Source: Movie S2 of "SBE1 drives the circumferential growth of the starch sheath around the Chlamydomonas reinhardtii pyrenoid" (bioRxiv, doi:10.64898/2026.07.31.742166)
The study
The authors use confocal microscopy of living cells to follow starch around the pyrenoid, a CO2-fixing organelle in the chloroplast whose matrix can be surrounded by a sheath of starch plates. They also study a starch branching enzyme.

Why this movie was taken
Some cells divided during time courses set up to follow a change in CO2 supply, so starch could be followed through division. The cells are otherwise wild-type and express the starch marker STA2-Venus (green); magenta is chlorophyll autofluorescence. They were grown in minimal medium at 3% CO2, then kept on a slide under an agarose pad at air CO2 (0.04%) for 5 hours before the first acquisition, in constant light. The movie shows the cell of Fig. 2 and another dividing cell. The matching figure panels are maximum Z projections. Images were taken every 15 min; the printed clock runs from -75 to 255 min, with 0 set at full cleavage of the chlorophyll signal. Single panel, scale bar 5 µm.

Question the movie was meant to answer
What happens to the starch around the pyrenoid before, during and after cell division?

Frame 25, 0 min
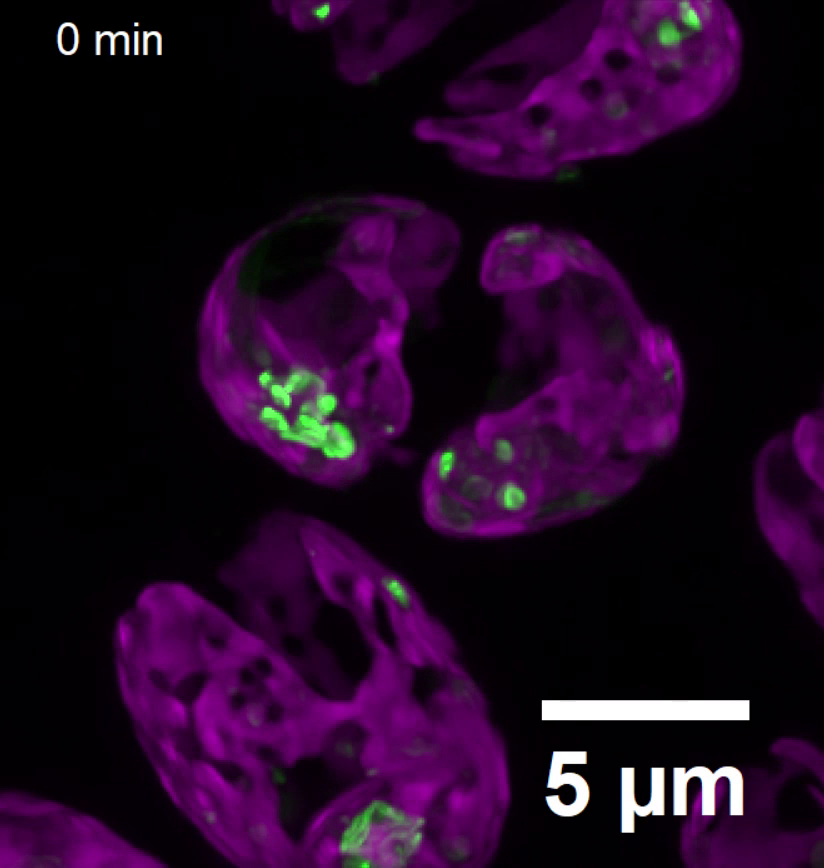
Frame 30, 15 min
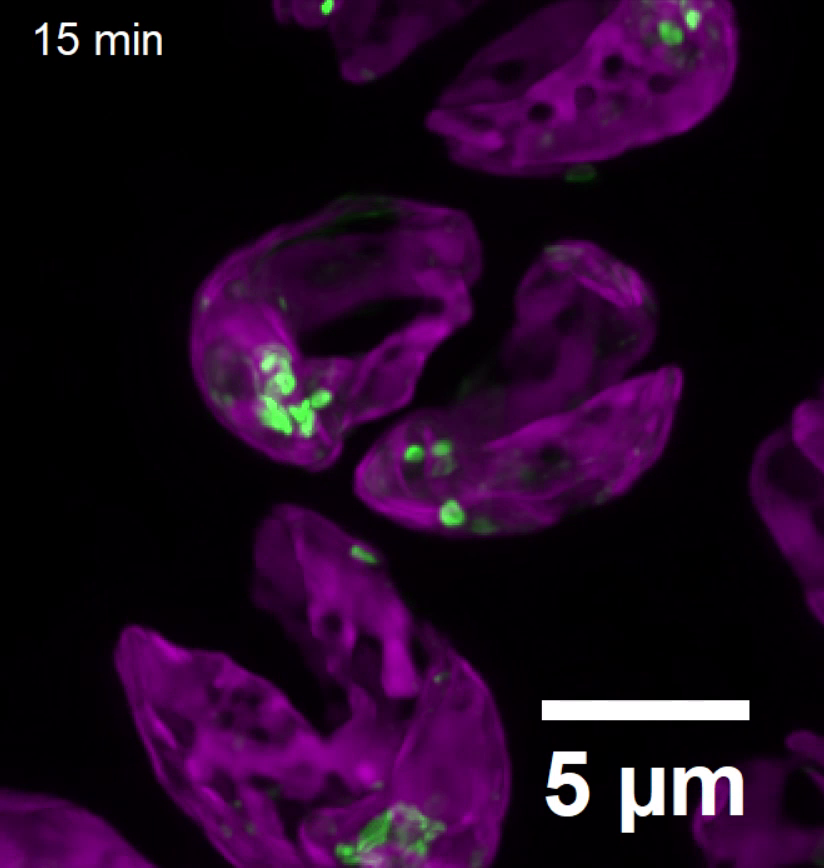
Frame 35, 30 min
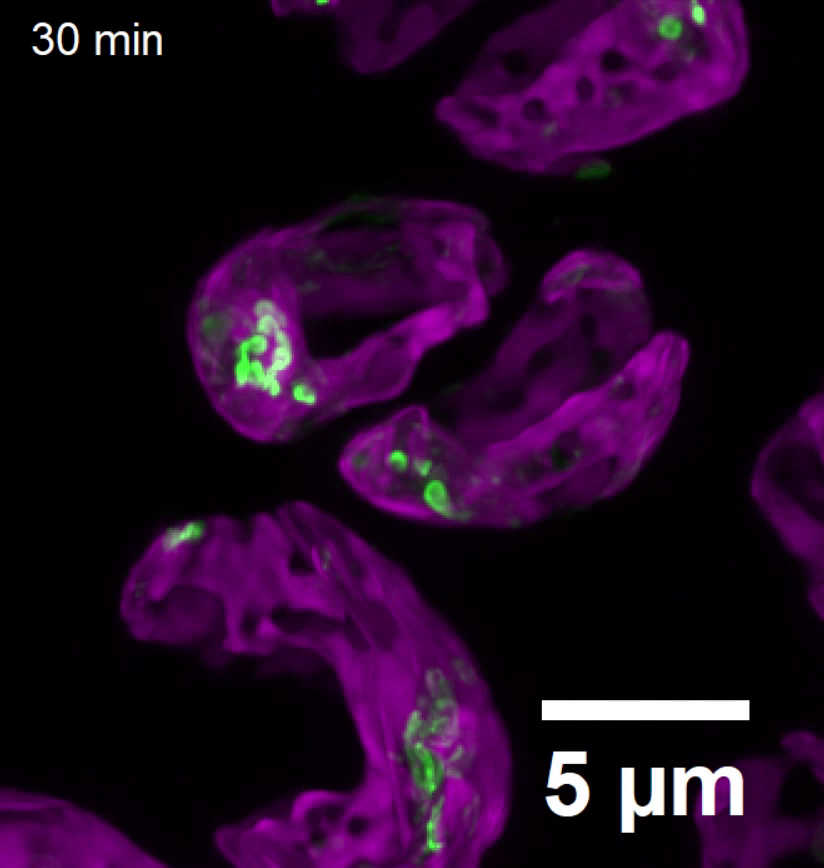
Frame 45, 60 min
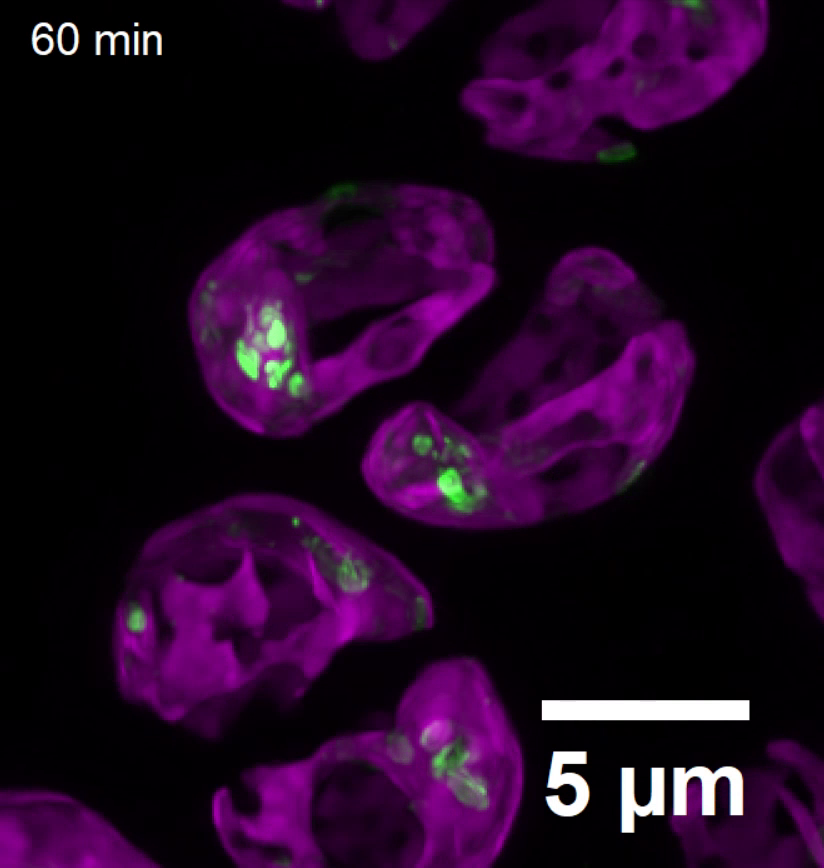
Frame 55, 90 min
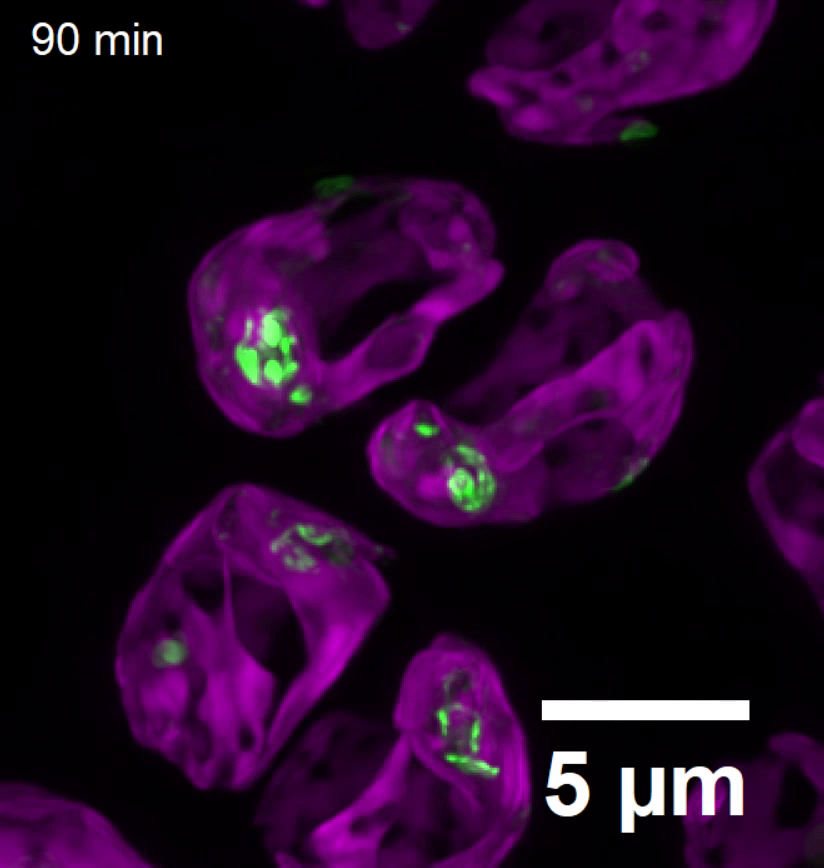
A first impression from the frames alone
Sisters reach similar sheaths from very unequal plate inheritance by different routes. Frames: at 0 min one daughter holds at least six bright bodies and the other about three. The starch-poor one forms arcs (75 min), a ring (120-135 min) and a compact mesh (180 min), with its STA2 signal rising about threefold. The starch-rich one gathers thick plates and fills gaps with fainter STA2. Inference: a daughter can sense an uncovered pyrenoid surface and place starch there, so coverage may be regulated by available surface rather than by how much starch was inherited.

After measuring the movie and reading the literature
Starch-poor daughter cell rebuilds its pyrenoid starch coat
In one of the two sister pairs in this movie, the daughter alga that received little starch builds a compact starch coat around its pyrenoid within about three hours, as the paper itself reports; its coat stays smaller than its sister's, and the second pair shows no such rise.

What counts against the claim comes first. The idea that a daughter senses bare pyrenoid surface and compensates for poor inheritance needs a matrix marker, a starch measure independent of STA2 and many sister pairs. None exists here. The proxies available go against it: in the second sister pair of this movie neither daughter gains sheath signal (88k to 35k and 235k to 88k), and among four undivided cells in Movie S4 the two richer ones gain most (+75k, +143k v +39k, +37k).

For the named pair, the description is largely right. The mother's sheath breaks into plates before cleavage. At cleavage the rich sister holds 4.6 times the bright STA2-Venus signal of the poor one (864k v 187k). The rich sister regathers its plates with no net gain. The poor sister's main body extends into an arc, a ring and a compact mesh by 180 min, with bright signal up 2.7-3.0 times. So the rise in a starch-poor sister is seen in 1 of 2 pairs.

Two statements need correction. The sheaths end alike in pattern and filled fraction (0.75 v 0.77), but the poor sister's is smaller (1.77 v 2.36 um2) with 63% of the signal. And threefold marker is not threefold starch: its whole-cell green moves only from 524k to 585k (peak 671k) while dim signal falls from 336k to 84k. Relocation of marker is plausible, but these are clipped, deconvolved max projections.

The simpler account is that starch starts and spreads on bare matrix after each pyrenoid re-forms. This is inferred from SAGA1/SAGA2 work and pyrenoid re-condensation, not tested here.

Movie S3 supports building without inheritance: 2 of 2 progeny of the plate-free daughter have sheath starch by 300-320 min. It also shows something the text I read does not describe. In the plate-rich daughter, local-contrast starch signal falls from 201k to 61k by 50 min, and to 20k in its progeny at 80 min. A neighbour dims only by a quarter to a third, so bleaching alone is unlikely to account for it. This is one family, and starch loss was not separated from STA2 release.

The source paper already reports the finding, naming a 90-180 min recovery by reuse and new growth, and Fig. 2 shows these very sisters. Figs 1, 3 and 6 and the supplement text add no sister measurements. The observation is real for one pair and already in print; the regulatory inference is not supported.

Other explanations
1. STA2-Venus moves from stroma and small granules to the sheath, inflating the apparent gain. For: near-flat whole-cell green with dim signal falling in the poor sister; dim signal also falls in 4 of 4 S4 cells after 15-30 min. Against: projection sums are not additive, and growth of arcs needs new surface for binding. Contributes to the size of the rise: 0.55. Sole cause of the shape change: 0.1.
2. Low-CO2 acclimation rather than a division response. For: undivided S4 cells make rings over similar hours (Fig. 3); Fig. 1 shows sheath growth with stromal signal loss. Against: this mother already had a sheath at -75 min that broke up. Same machinery: 0.7; overlaps with the main explanation.
3. Sensing of uncovered surface that compensates for inheritance. For: poor sister +315k, rich sister no gain (1 pair). Against: second pair, no catch-up; in S4 the two richer cells gain +75k and +143k, the two poorer +39k and +37k; the rich sister is clipped; final sheaths unequal. 0.05.
4. Focus, bleaching or segmentation artefact. Against: ordered shape change over many time points with the sister in the same image. 0.03 for the shape change; bleaching may explain some or all of the second pair's fall.

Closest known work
Nearest: the source preprint (PMC13484568, read as the supplied PDF, large passages). Same pair, same conclusion. Left over: measurements and the S3 plate loss.
PMC13167743 (opened, passages): SAGA1/SAGA2 initiate starch at the matrix surface and starch then grows around it; saga2 coverage is low at 3 h and normal at 21 h. Same: recovery of coverage from a poor start. Differs: fixed-cell TEM after a CO2 shift, no sisters.
PMC13086578 (opened, passages): KEY1; the pyrenoid dissolves at division and coarsens to one per descendant. Same: source of the new surface. Differs: passages read do not follow starch.
PMC10823261 (opened, passages): SAGA1/2 bring starch to a Rubisco condensate in Arabidopsis. Differs: no division.
PMC4283981 (not opened, abstract opening only): SS4 and granule formation with chloroplast division.

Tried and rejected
Splices or duplicates: only regular holds. 'Gain inverse to inheritance': fails in S4 and in the second S2 pair. A check's upper daughter outline cut through its pyrenoid, so that result is discarded and replaced by a check. First S3 pass included part of the scale bar and was replaced by checks. The S3 top-left box in a check includes timestamp text and is not used. Shared dips at 45 and 225 min affect both sisters, so single points were not over-read. Six searches returned no earlier live sister-pair record of sheath starch; this is limited to titles and abstracts in PMC.

